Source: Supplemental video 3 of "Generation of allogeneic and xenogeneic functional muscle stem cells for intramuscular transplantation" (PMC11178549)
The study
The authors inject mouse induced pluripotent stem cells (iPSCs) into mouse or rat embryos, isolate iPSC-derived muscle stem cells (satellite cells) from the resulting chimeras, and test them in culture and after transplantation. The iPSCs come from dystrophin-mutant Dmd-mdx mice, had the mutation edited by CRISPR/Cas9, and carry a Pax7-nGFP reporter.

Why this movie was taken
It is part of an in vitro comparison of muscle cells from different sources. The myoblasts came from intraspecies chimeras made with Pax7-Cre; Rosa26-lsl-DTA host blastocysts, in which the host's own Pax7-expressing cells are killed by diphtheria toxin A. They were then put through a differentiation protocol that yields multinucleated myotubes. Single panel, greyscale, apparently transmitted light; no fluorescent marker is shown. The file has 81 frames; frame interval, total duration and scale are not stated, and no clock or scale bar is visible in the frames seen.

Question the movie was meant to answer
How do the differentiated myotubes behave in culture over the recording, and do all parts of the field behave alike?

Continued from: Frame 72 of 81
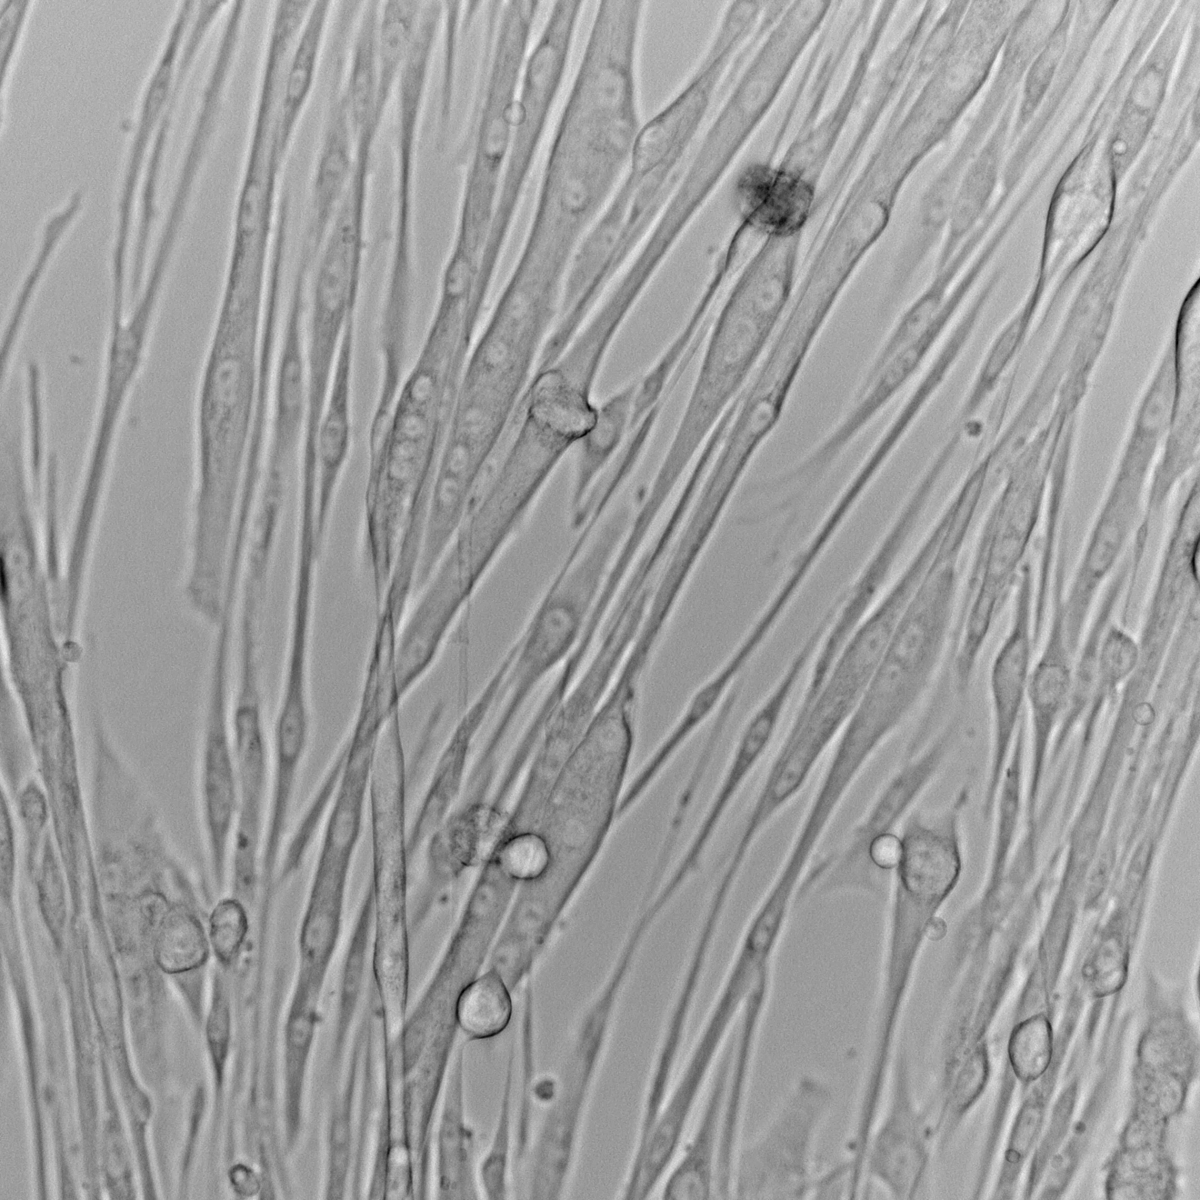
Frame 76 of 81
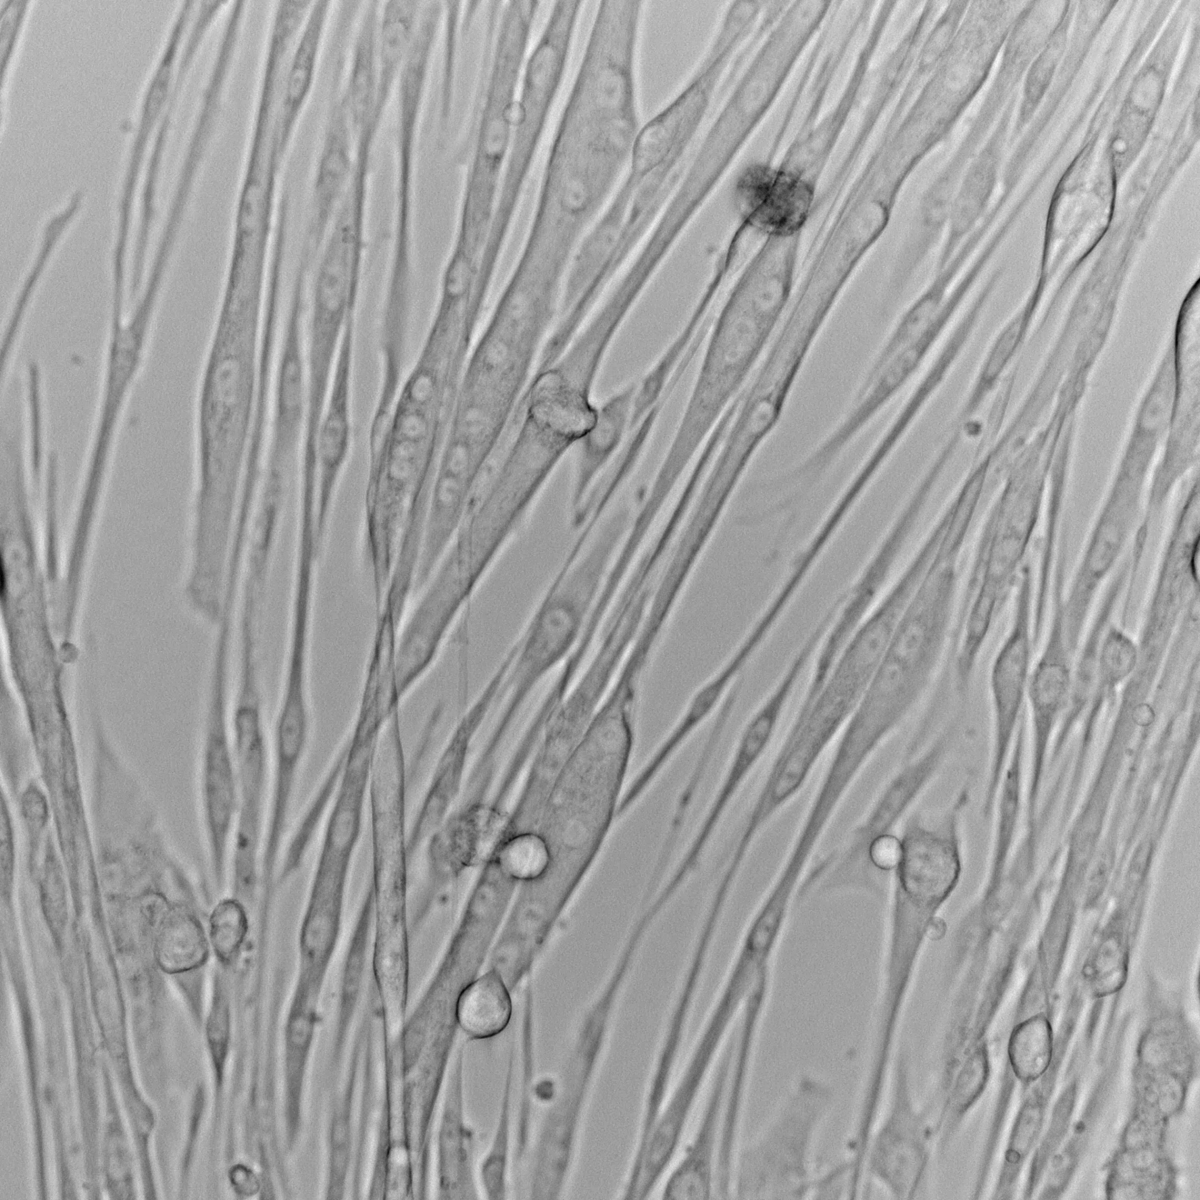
The outermost bundle completes another cycle: extended at frame 73, shortened again by frame 75 and extended at frame 76. It now beats about every three frames, roughly twice as often as at the start if frames are evenly spaced. Warming or handling of the dish, or a change in membrane excitability, could raise the rate; nothing here distinguishes these.

The slender fibres below the bright spindle-shaped cell keep moving along their axis, and at frame 74 the spindle-shaped cell is carried away from the rounded pair. The thin fibre at the gap edge twitches in that same frame and is back at frame 75.

The frame 38 fibre and the wide tubes keep their nuclei and edges in place. Both have contracted earlier in the recording, so their present stillness is rest between events and not an inability to contract. For tubes that have never moved, rest and immaturity remain equally possible.

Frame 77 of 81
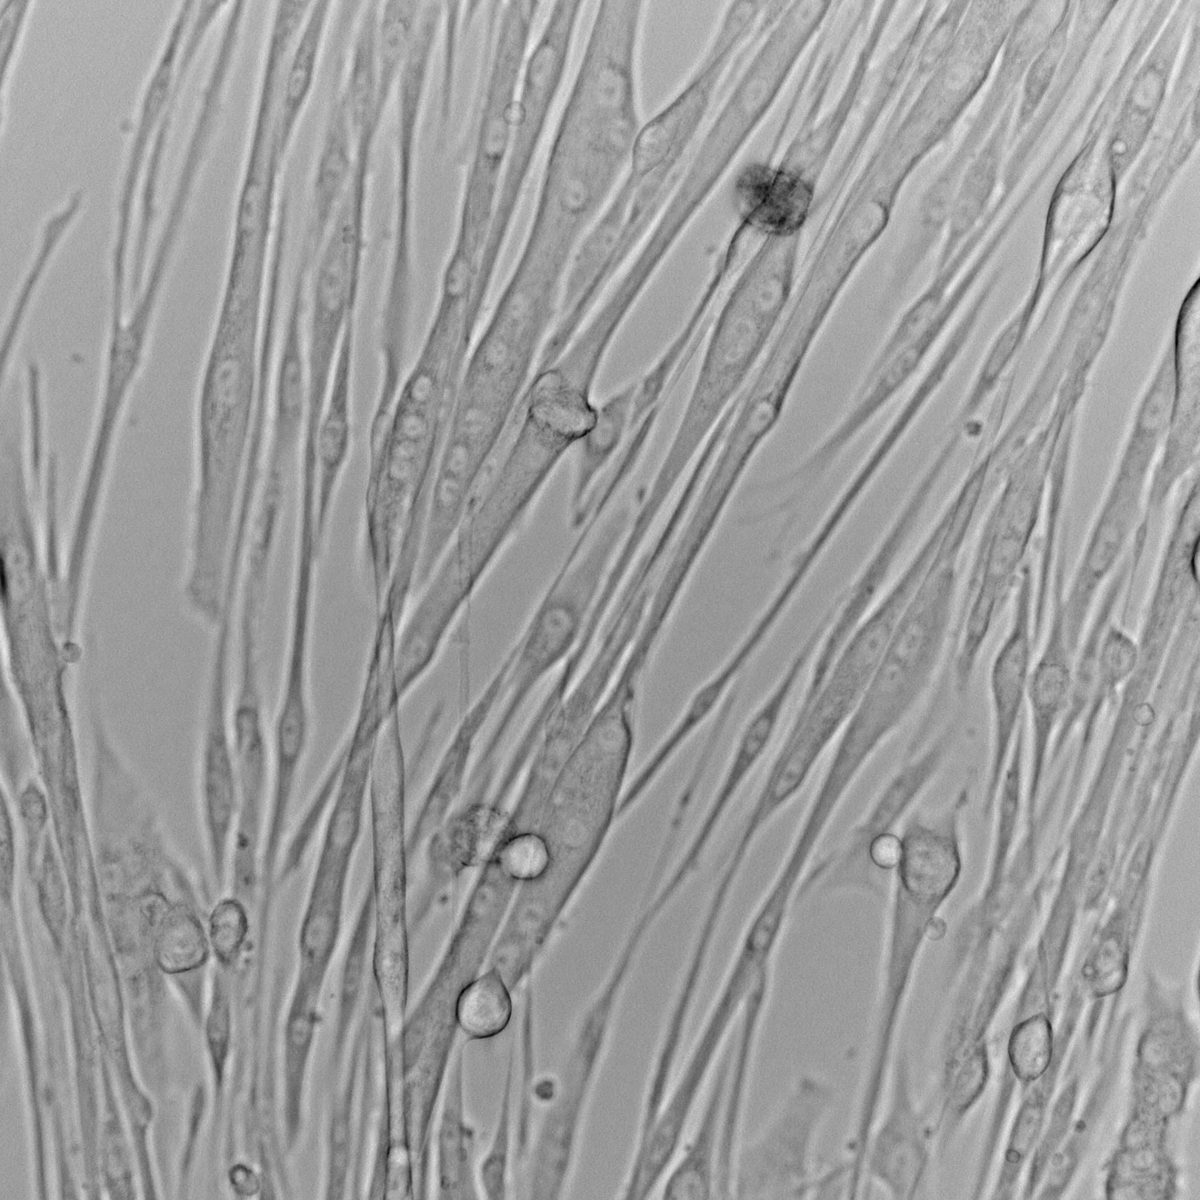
The outermost bundle contracts between these two frames. In its thick tube beside the large gap, the edge bulges toward the gap next to the attached round body and the outline looks wider and more kinked, and the round body is carried slightly toward the gap. The swelling on the slender tube farther along slides toward this bulge by about a fifth of a nuclear length. The blunt-ended tube across the gap stays in place, so drift of the culture does not explain it.

A muscle fibre keeps roughly constant volume, so when calcium release engages cross-bridges, a shortening segment should thicken. Thickening here, with material farther along drawn toward it, fits active shortening within the view better than a simple tug from outside. It is one more beat of the bundle's established rhythm.

Other fibres move in the same step: the line by the spindle-shaped cell shortens, and the clump and its partner fibre jerk. Their timings have differed before, so this coincidence need not mean a shared trigger. The frame 38 fibre shows no matching pull.

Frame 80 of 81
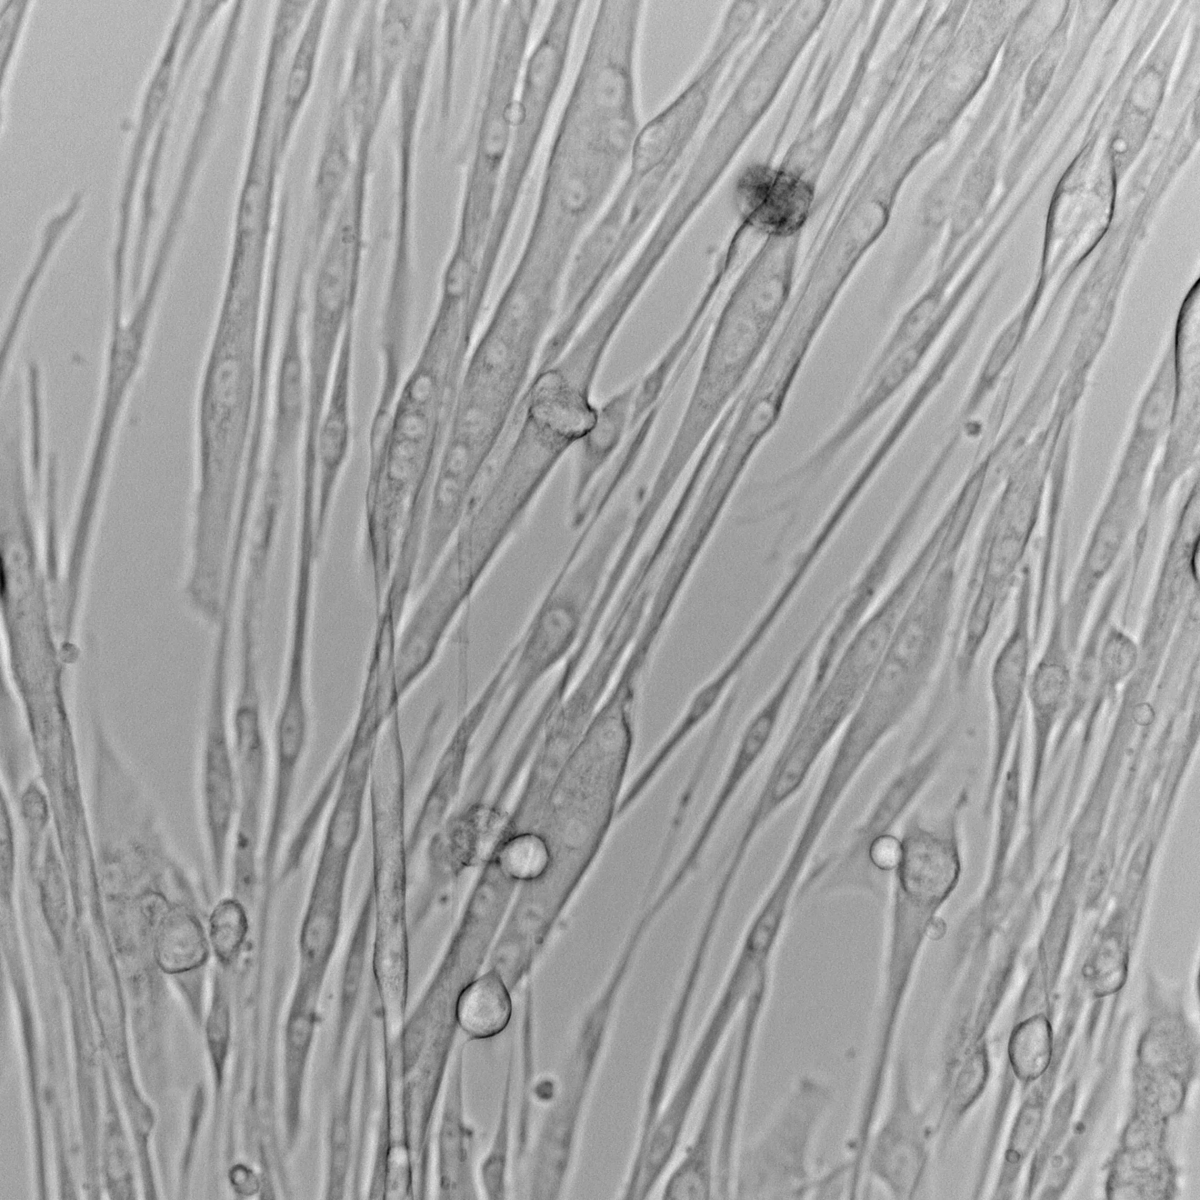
The outermost bundle finishes its contraction and relaxes fully. It is most shortened at frame 78, and at frame 79 the swelling has slid back by about a third of a nuclear length to the extended position, where it largely remains at frame 80. The thick tube near the attached round body is again narrower and less kinked, and the blunt-ended tube across the gap holds its place. The recoil is as large as in earlier beats and is complete within one frame step. Calcium reuptake by SERCA would let cross-bridges detach and the elastic fibre regain its resting length.

The thin fibre at the gap edge twitches at frame 78. Around the bright spindle-shaped cell, the slender multinucleated fibres shift along their axis and by frame 80 have moved away from the rounded pair, the lengthening phase of their own movement.

The blunt-ended tube, most wide tubes and the frame 38 fibre stay at rest, so the bundle's beat has recruited none of them and there is still no shared rhythm.

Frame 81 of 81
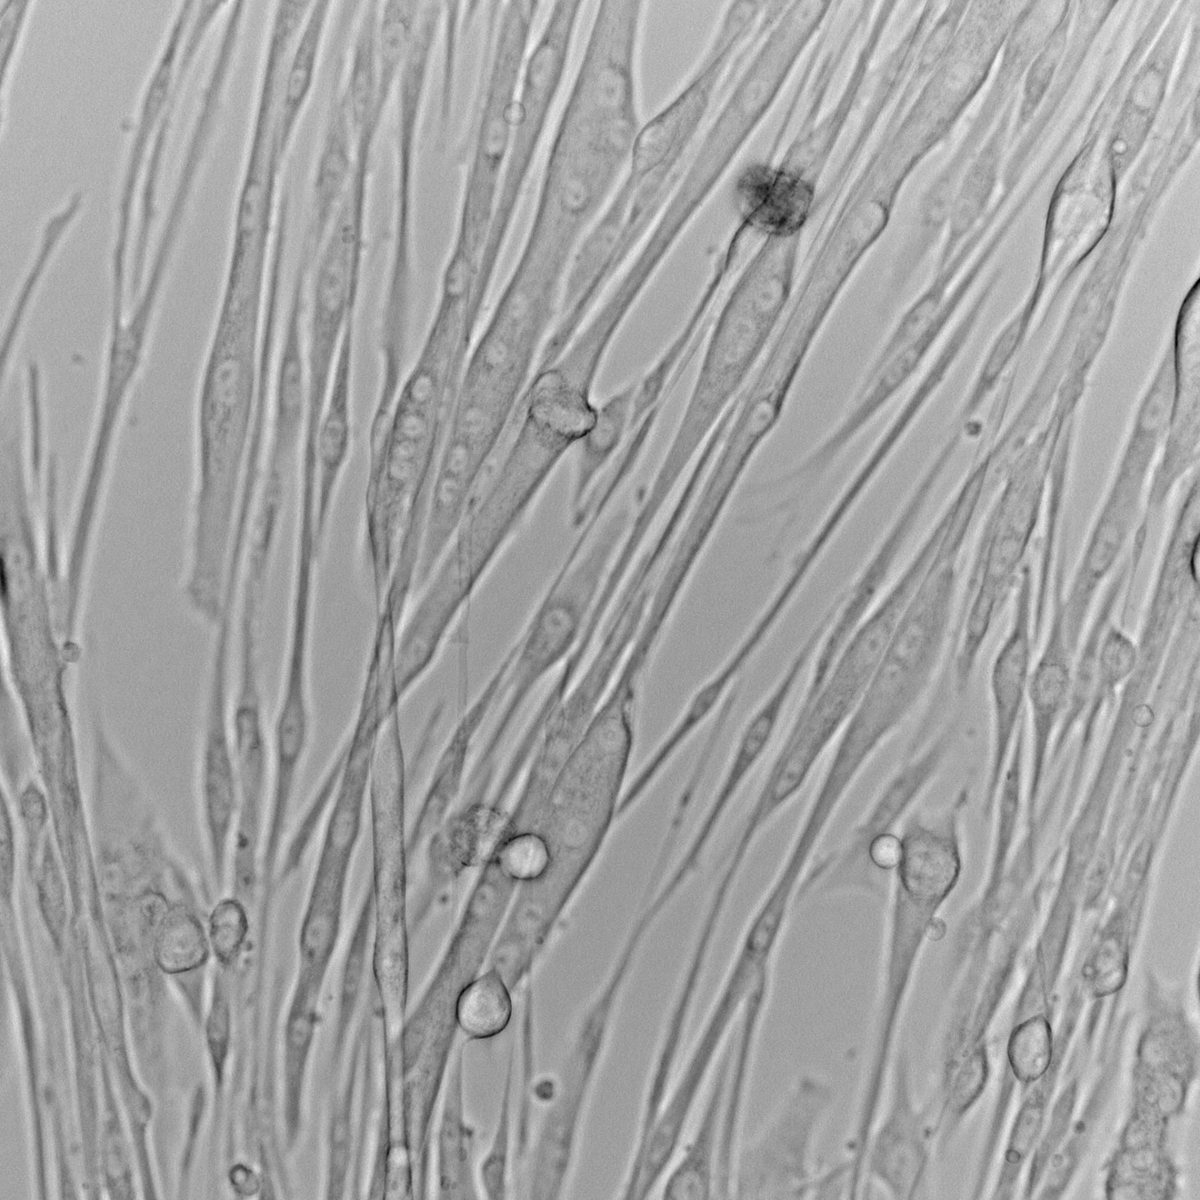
The culture ends in mid-beat. In this last step the outermost bundle shortens again: its swelling slides up the fibre axis by about a quarter of a nuclear length and the attached round body moves toward the gap. The slender fibres by the spindle-shaped cell also begin to shorten toward the rounded pair, and the densely packed fibres near the small rounded cells shift slightly along their axes.

Across the recording, the parts of the field do not behave alike. The outermost bundle beats rhythmically throughout, at first about every six frames and later about every three. Thin fibres by the spindle-shaped cell and the clump move repeatedly on their own schedules. The frame 38 fibre fires a short run at frames 33, 38, 44 and 50, and the wide tube by the crossing fibre twitches at frame 62. Other tubes, such as the blunt-ended one, stay still. This suits spontaneous calcium release in individual fibres or small groups without one pacemaker. The still tubes may be resting or immature; calcium imaging or electrical pacing could separate these. Nothing here tests dystrophin restoration.

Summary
Muscle progenitors in this culture have fused into long, mostly parallel myotubes with many nuclei, and several contract spontaneously. In such fibres generally, depolarisation releases calcium from the sarcoplasmic reticulum, sarcomeres shorten, and SERCA takes the calcium back up so the fibre relaxes. The outermost bundle beats through all 81 frames: a swelling on it slides by about a third of a nuclear length, and the tube thickens and kinks as it shortens. I count about 22 contractions, five to six frames apart until frame 27 and typically about three apart later. One central fibre pulls its nuclei toward a crossing fibre at frames 33, 38 and 44, more weakly at 50, then stops. At frame 62 a wide tube probably twitches and drags the crossing fibre sideways. Slender fibres near the bright spindle-shaped cell and the dark clump move repeatedly. The blunt-ended tube and many others stay still. Calcium was not imaged. I saw no fusion, migration or detachment. Elapsed time is unknown.

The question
The movie answers it for contraction. These myotubes are spontaneously contractile and remain intact, and the field does not behave uniformly: rhythmic, intermittently firing and silent fibres lie side by side. The bundle's beat shows no consistent timing relation to the other moving groups, so I find no shared rhythm. Two limits matter. Without a frame interval, rates cannot be given in beats per second, and the faster movements are near the limit of sampling. A source outside the view could contribute to the bundle's motion. Neither donor origin nor dystrophin function is tested.

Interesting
First, the outermost bundle's beat becomes roughly twice as frequent during the recording while other fibres keep their own timing. A change in that bundle's excitability may explain this. I am confident of the movement, and of the rate change if frames are evenly spaced, but less of its cause. Faster imaging with a calcium indicator, then blebbistatin to block myosin, would test it.

Second, neighbours sometimes move with or just after an active fibre: at frame 34 a tube beside the central fibre moves one frame late, and at frame 62 the crossing fibre is dragged. Force may pass between touching cells, or excitation may spread; cultured rat myotubes can be electrically interconnected (PMC5095645). My confidence is high for the movement and low for the mechanism. Pacing one fibre while mapping calcium and displacement would separate these.

Third, the central fibre fires a run of four pulls five to six frames apart, and the last is weaker and leaves its nuclei slightly displaced. Store depletion or slipping anchorage could explain this, which is a guess. Longer recording with calcium imaging, then staining for sarcomeric α-actinin, would show whether active and silent tubes differ in store filling or sarcomere maturity.

